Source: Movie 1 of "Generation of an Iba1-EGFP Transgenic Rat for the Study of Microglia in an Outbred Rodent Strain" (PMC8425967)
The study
The authors made a knock-in Sprague Dawley rat in which EGFP is expressed from the endogenous Iba1 gene, a gene used to mark microglia (the brain's resident macrophages). They characterise which cells carry EGFP and test whether the line can be used for cell sorting and live imaging.

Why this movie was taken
It is part of the live-imaging test in acute brain slices. The tissue is a coronal slice, about 0.5 mm thick, from a postnatal day 7 homozygous (EGFP+/+) pup; the brain region is not stated. Green is EGFP, which fills the microglia, cell bodies and processes alike. Single field of view, confocal, 60x oil objective; z-stacks (1 µm steps through 10 µm of tissue) once per minute for about 20 min. After the fourth frame, 1 mM ATP was added to the bath, so it reached the whole slice rather than a point; the label "+ATP" marks this. There is no printed clock. Scale bar 20 µm.

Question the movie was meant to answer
Can individual microglia and their processes be followed over time with this reporter, and what, if anything, do their shape and movement do before and after ATP is added?

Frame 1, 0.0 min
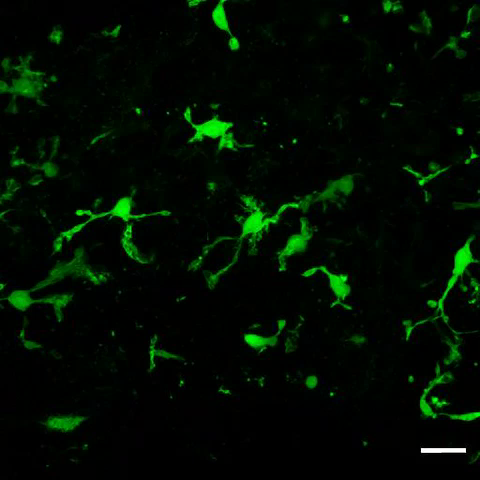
Microglia, the brain's resident macrophages, are shown here at an immature stage. EGFP made from the Iba1 locus fills their cytoplasm, so it reports cell shape rather than activation or calcium. Microglia normally survey tissue by extending and retracting actin-based processes. In other work, ATP leaking from damaged cells acts on P2Y12 receptors and draws processes toward the source. Bath ATP gives no lasting point source, so the test is whether process shape or motility changes generally; 1 mM is also enough to engage low-affinity P2X7 receptors.

Before ATP, these cells are polarised and only modestly branched. Most have a compact soma of about 10 µm and a few thick primary processes, many ending in bulbs or flattened, ruffled tips that are probably exploratory endings. A central cell bears short, fine protrusions around its soma as well as longer processes reaching about 30 µm, while some neighbours are stubbier, with few branches. This mixture fits the postnatal transition from amoeboid to ramified microglia, although slicing injury could also have simplified the cells. Isolated EGFP-positive pieces are probably processes of cells lying mostly outside the 10 µm stack. One frame cannot show motility; the pre-ATP frames must supply that baseline.

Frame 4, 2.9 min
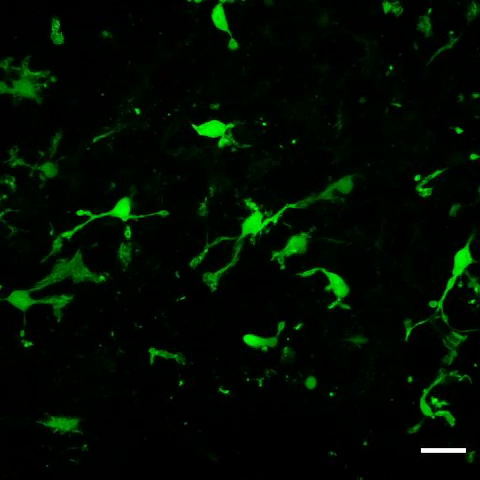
Before any ATP arrives, these immature microglia are already remodelling their processes while their somata stay anchored, so this is basal surveillance and the baseline for the ATP test. Growth and withdrawal occur side by side. One curved cell at the field's edge holds a long process for the first minute, then pulls it back by at least 10 µm over the next two as its tip ruffles, while its opposite arm sends out a fine new branch. The cell above the centre withdraws a bulbous process completely, and the central cell trims about a fifth of its protrusions near the soma but keeps most of its spiky outline. Other arms barely move.

Withdrawal slightly outweighs growth: the area covered by EGFP-filled cell falls by about 5% in these three minutes while somata keep their brightness. Some net retraction therefore precedes the drug, so later shrinkage cannot simply be credited to ATP. This speed suggests local actin turnover, although tilting out of the 10 µm stack could mimic some shortening. Several isolated EGFP-positive pieces reshape into sheets or folds each minute, supporting the idea that they are living process tips rather than debris. No common direction is evident.

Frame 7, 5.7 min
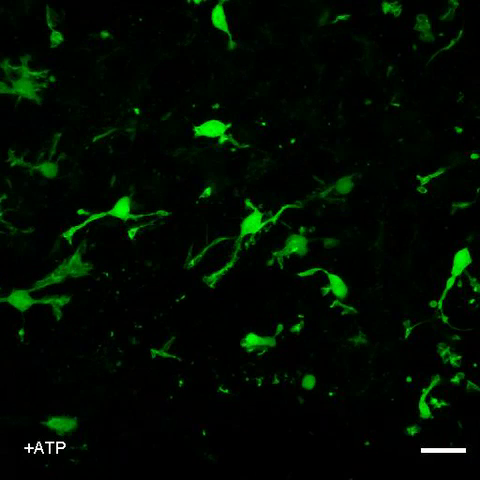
In the first two minutes or so of bath ATP, these immature microglia keep remodelling with somata anchored, and the balance may be tipping from spread endings toward slimmer, withdrawn ones. The central cell's left arm loses its bulbous tip by the first ATP frame, and its lower tip then narrows. A neighbour's broad triangular sheet shrinks, the spiky cell low in the slice becomes smoother, and the curved edge cell loses much of its branched arms.

Extension continues too: a short, blunt cell pushes ruffles from its soma, and one isolated process piece grows a second prong. Another fans out, then collapses into a compact body with a thin arm.

ATP probably shifts actin dynamics through purinergic receptors, but similar withdrawals occurred beforehand, and drug penetration may lag, so an ATP effect is not yet established. There is no shared direction, as expected without a point source, and no widespread EGFP loss suggesting P2X7-driven lysis.

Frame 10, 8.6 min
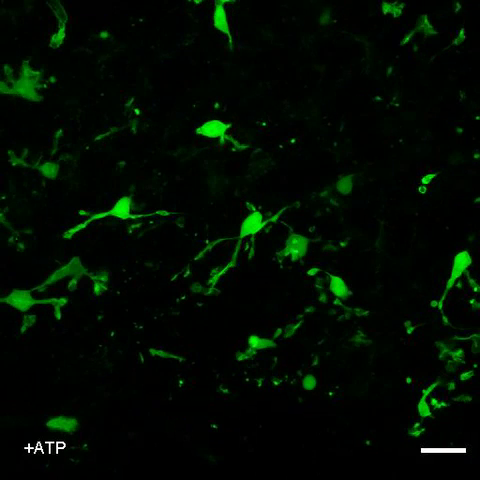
About five minutes into bath ATP, these microglia are shifting their actin-driven protrusion from the soma to process ends: somata smooth, stems thin, and new sheets or bulbs form at the tips. The central cell shows this best, losing about a quarter more of its perisomatic protrusions while its right arm thins and fades. The ragged cell low in the slice rounds into an even oval. The triangular-sheet cell narrows while a fan opens at its end and then divides. The central cell's lower tip swells, then gives way to a pale lobe beside a ragged ending, and its left arm shortens. The stubby cell below pushes out a similar lobe that crumples within a minute.

The clearest new feature is a scatter of small lamellar plates between the stubby cell and the cell below and right of the centre, whose own arm gains a bulb on a thin neck. Such isolated pieces were nearly constant in number before ATP and for the first minutes after it, but rise by about a quarter here. They are probably tips joined by necks too thin or too deep to see. In other work, ATP acting through P2Y12 extends bulb-tipped processes (PMC7769883), so it is a plausible driver. The broad timing fits ATP, but basal turnover could still explain part of this, and no shared direction has appeared.

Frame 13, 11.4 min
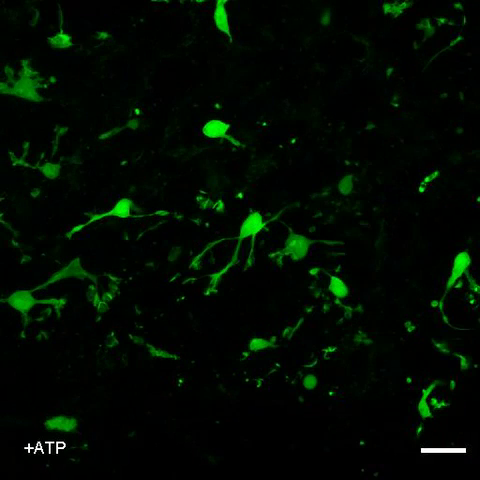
The microglia keep concentrating membrane activity at the ends of thin stems, and these endings now fold as well as spread. The triangular-sheet cell turns its fan into a cluster of cup- and ring-shaped profiles. The central cell's left arm reaches out as a fine strand, forms looped lobes, then tightens to a small flared tip; its short arm below the soma lengthens into a tipped process, while its lower ending is remade each minute. The rings are probably curved actin-driven lamellae seen edge-on, which could engulf fluid or debris, but no uptake is visible.

Growth and withdrawal remain local. The neighbour beside the central cell firms up a straight process of about 15 µm along the line of an earlier faint strand, so it is probably rebuilding an existing arm. Meanwhile the cell above rounds up and loses its pointed side, and the central cell sheds nearly half of its remaining perisomatic protrusions and reduces its right arm to a short, faint stem. Ruffled sheets appear beside the central soma with no visible parent, probably tips entering from another depth.

The repeated stem-and-tip form strengthens the case for an ATP response, without proving it. Somata stay put, and there is still no common direction or widespread EGFP loss.

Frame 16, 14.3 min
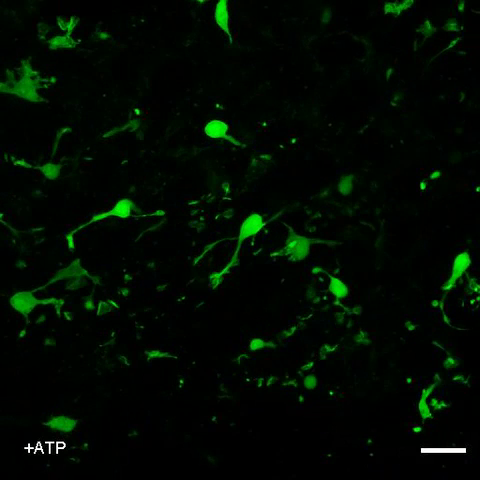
The microglia are still building broad, folded endings on thin stems, but individual endings are short-lived, so ATP, if it is responsible, is probably sustaining turnover rather than net growth. The upper-left cell replaces its single thin process with a fan of looped lobes, and the neighbour left of the central cell bends its arm and swells the tip into a blunt club. Meanwhile the central cell almost completely withdraws the short arm it had just lengthened, roughly 15 µm in three minutes, and its left arm loses its flared tip while its lower ending stays ruffled.

The triangular-sheet cell's cup cluster opens into separate plates and a bulb on a faint strand. The unattached ruffles near the central soma also scatter into small plates. These are probably lamellae joined by unresolved necks; shedding is possible, but reshaping each minute favours living tips. Somata remain anchored, and the low oval cell regains pointed ends, so its smoothing was reversible. The stubby cell is an exception: its soma profile shrinks by about a third and has dimmed, because the cell is thinning out or leaving the imaged depth.

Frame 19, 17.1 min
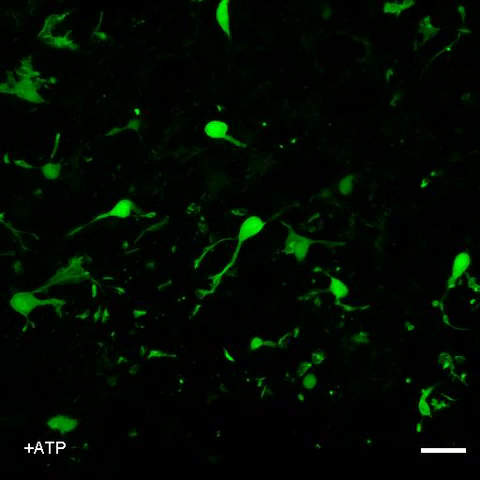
The microglia keep dismantling and rebuilding their process endings about 13 minutes into bath ATP, with stems and most somata outlasting the tips. The neighbour left of the central cell loses its blunt club, some 6 µm long, within the first minute and keeps a tapered arm. The upper-left cell gathers its looped lobes into one curved, ragged arm, while the central cell's lower ending puts out a pale lobe and then narrows into a bent tip.

Growth continues elsewhere: the triangular-sheet cell ruffles its margin and shows a fine strand, and the cell below and right of the centre lengthens its lower arm and gains a side process. The cell between them sheds its perisomatic ruffles and smooths. The low oval cell turns blunt again, so its outline fluctuates rather than progresses.

Small lamellar plates become most numerous at about 16 min, then thin out again. They gather in the sparsely covered tissue around the stubby cell, whereas their number changes little in the upper part of the slice, so tip building is regional even though no front converges on one point. One unattached piece looks split, then single again a minute later, which fits folded lamellae moving through the imaged depth better than fragmentation. There is no sign of widespread lysis.

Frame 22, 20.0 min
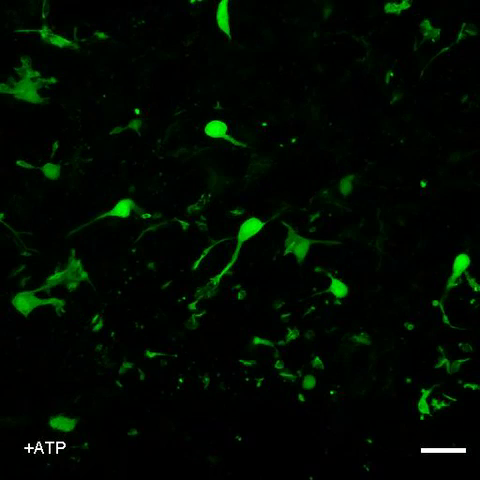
About 16 minutes into bath ATP, the microglia still turn over their process endings on stable stems. The central cell first draws its bent lower tip into a compact tuft, then opens a pale lobe that becomes a thin sheet ending in a small bulb, while its left arm barely changes. That sheet reaches almost to pieces that had looked separate, supporting thin lamellar connections.

A nearby unattached strand flares at its tip, and the upper-left cell exchanges its ragged arm for fine, straight spikes, probably bundled-actin filopodia. Meanwhile the cell below and right of the centre withdraws its recently lengthened lower arm, over 10 µm, and the triangular-sheet cell loses small branches below its soma.

Most somata remain anchored and bright, with no convergence on a single point or widespread lysis. The stubby cell is the exception: its rounded soma profile dwindles to a thin, dim remnant among looped lamellae, so it has either flattened or left the imaged depth. The reporter resolves individual processes, but basal turnover and the lack of an untreated control leave the apparent ATP shift toward stem-and-tip endings suggestive.

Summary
Microglia survey tissue by building and dismantling actin-based processes, and cytoplasmic EGFP reports the resulting shape. Before ATP (0–2.9 min), these immature cells already extended, ruffled and withdrew arms from largely stationary somata, with a slight net loss. Bath ATP followed, and remodelling continued without converging on one point.

By 5.7 min the cell above the centre had lost most of its processes and the central cell about a third of its perisomatic protrusions; the central cell continued to smooth until about 14 min, when roughly a fifth remained. From about 8.6 min, activity was most obvious at the ends of thin stems as bulbs, fans and cup-like lamellae, which often changed within a minute, and small isolated plates rose from about 55 before ATP to about 90–105 at 14–16 min. The central cell's right arm faded to a faint stem by 11.4 min, while its lower arm reached farther through a thin sheet at 20.0 min. The cells therefore redistributed protrusion and pruned some arms: EGFP-covered area fell by about a quarter overall. Most somata remained bright, which argues against bleaching or widespread lysis. P2Y12 signalling is a plausible driver, since ATP extends bulb-tipped processes through it in other work (PMC7769883), but no receptor was tested here.

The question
The movie answers this partly. It clearly shows that individual microglia and many processes can be followed: the central and left-hand cells remain identifiable from 0.0 to 20.0 min. Fine necks and processes leaving the 10 µm stack are harder to trace.

Before ATP, the 0.0–2.9 min frames show local extension and withdrawal. Afterwards, the 8.6, 11.4, 14.3 and 20.0 min frames show continued turnover, smoother somata and more stem-and-tip endings, without directed migration. The area of process gained plus lost each minute stayed near its starting value, so ATP did not markedly speed the cells up; it is the form and place of the activity that changed. The retraction began before ATP and is weak evidence for a drug effect. The rise in small plates is better timed, being flat beforehand and climbing a few minutes after ATP. An ATP effect is plausible but unproven: the baseline is short, there is no vehicle control, and depth drift or slice ageing could contribute; slicing alone makes microglia retract processes (PMC11208608).

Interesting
1. One isolated V-shaped process near the right edge contracts to two touching bulbs by 8.6 min, separates into two rounded pieces by 14.3 min, and leaves one spot from 18.1 min. This could be local fragmentation, an exception to my living-tip reading, or withdrawal through depth. Confidence is low to moderate; deeper stacks with a membrane dye could distinguish them.

2. The cell right of the centre becomes angular with straight arms, while the cell above rounds up, its outline shrinking by about half. Microglia may differ in purinergic receptors, maturity or injury. The contrast is clear, its cause uncertain. P2Y12 and P2X7 blockers, followed by receptor staining of the imaged cells, would test this.

3. Small lamellar plates more than double in the tissue around the stubby cell from 8.6 min on but not in the upper part of the slice, while the stubby cell's soma profile shrinks to a remnant. This may mean tips drawn to that region by a local cue, shedding, or that cell moving in depth. The increase is clear, its origin is not. Vehicle-treated slices, thicker volumes and sparse labelling could trace the plates to their parent cells.

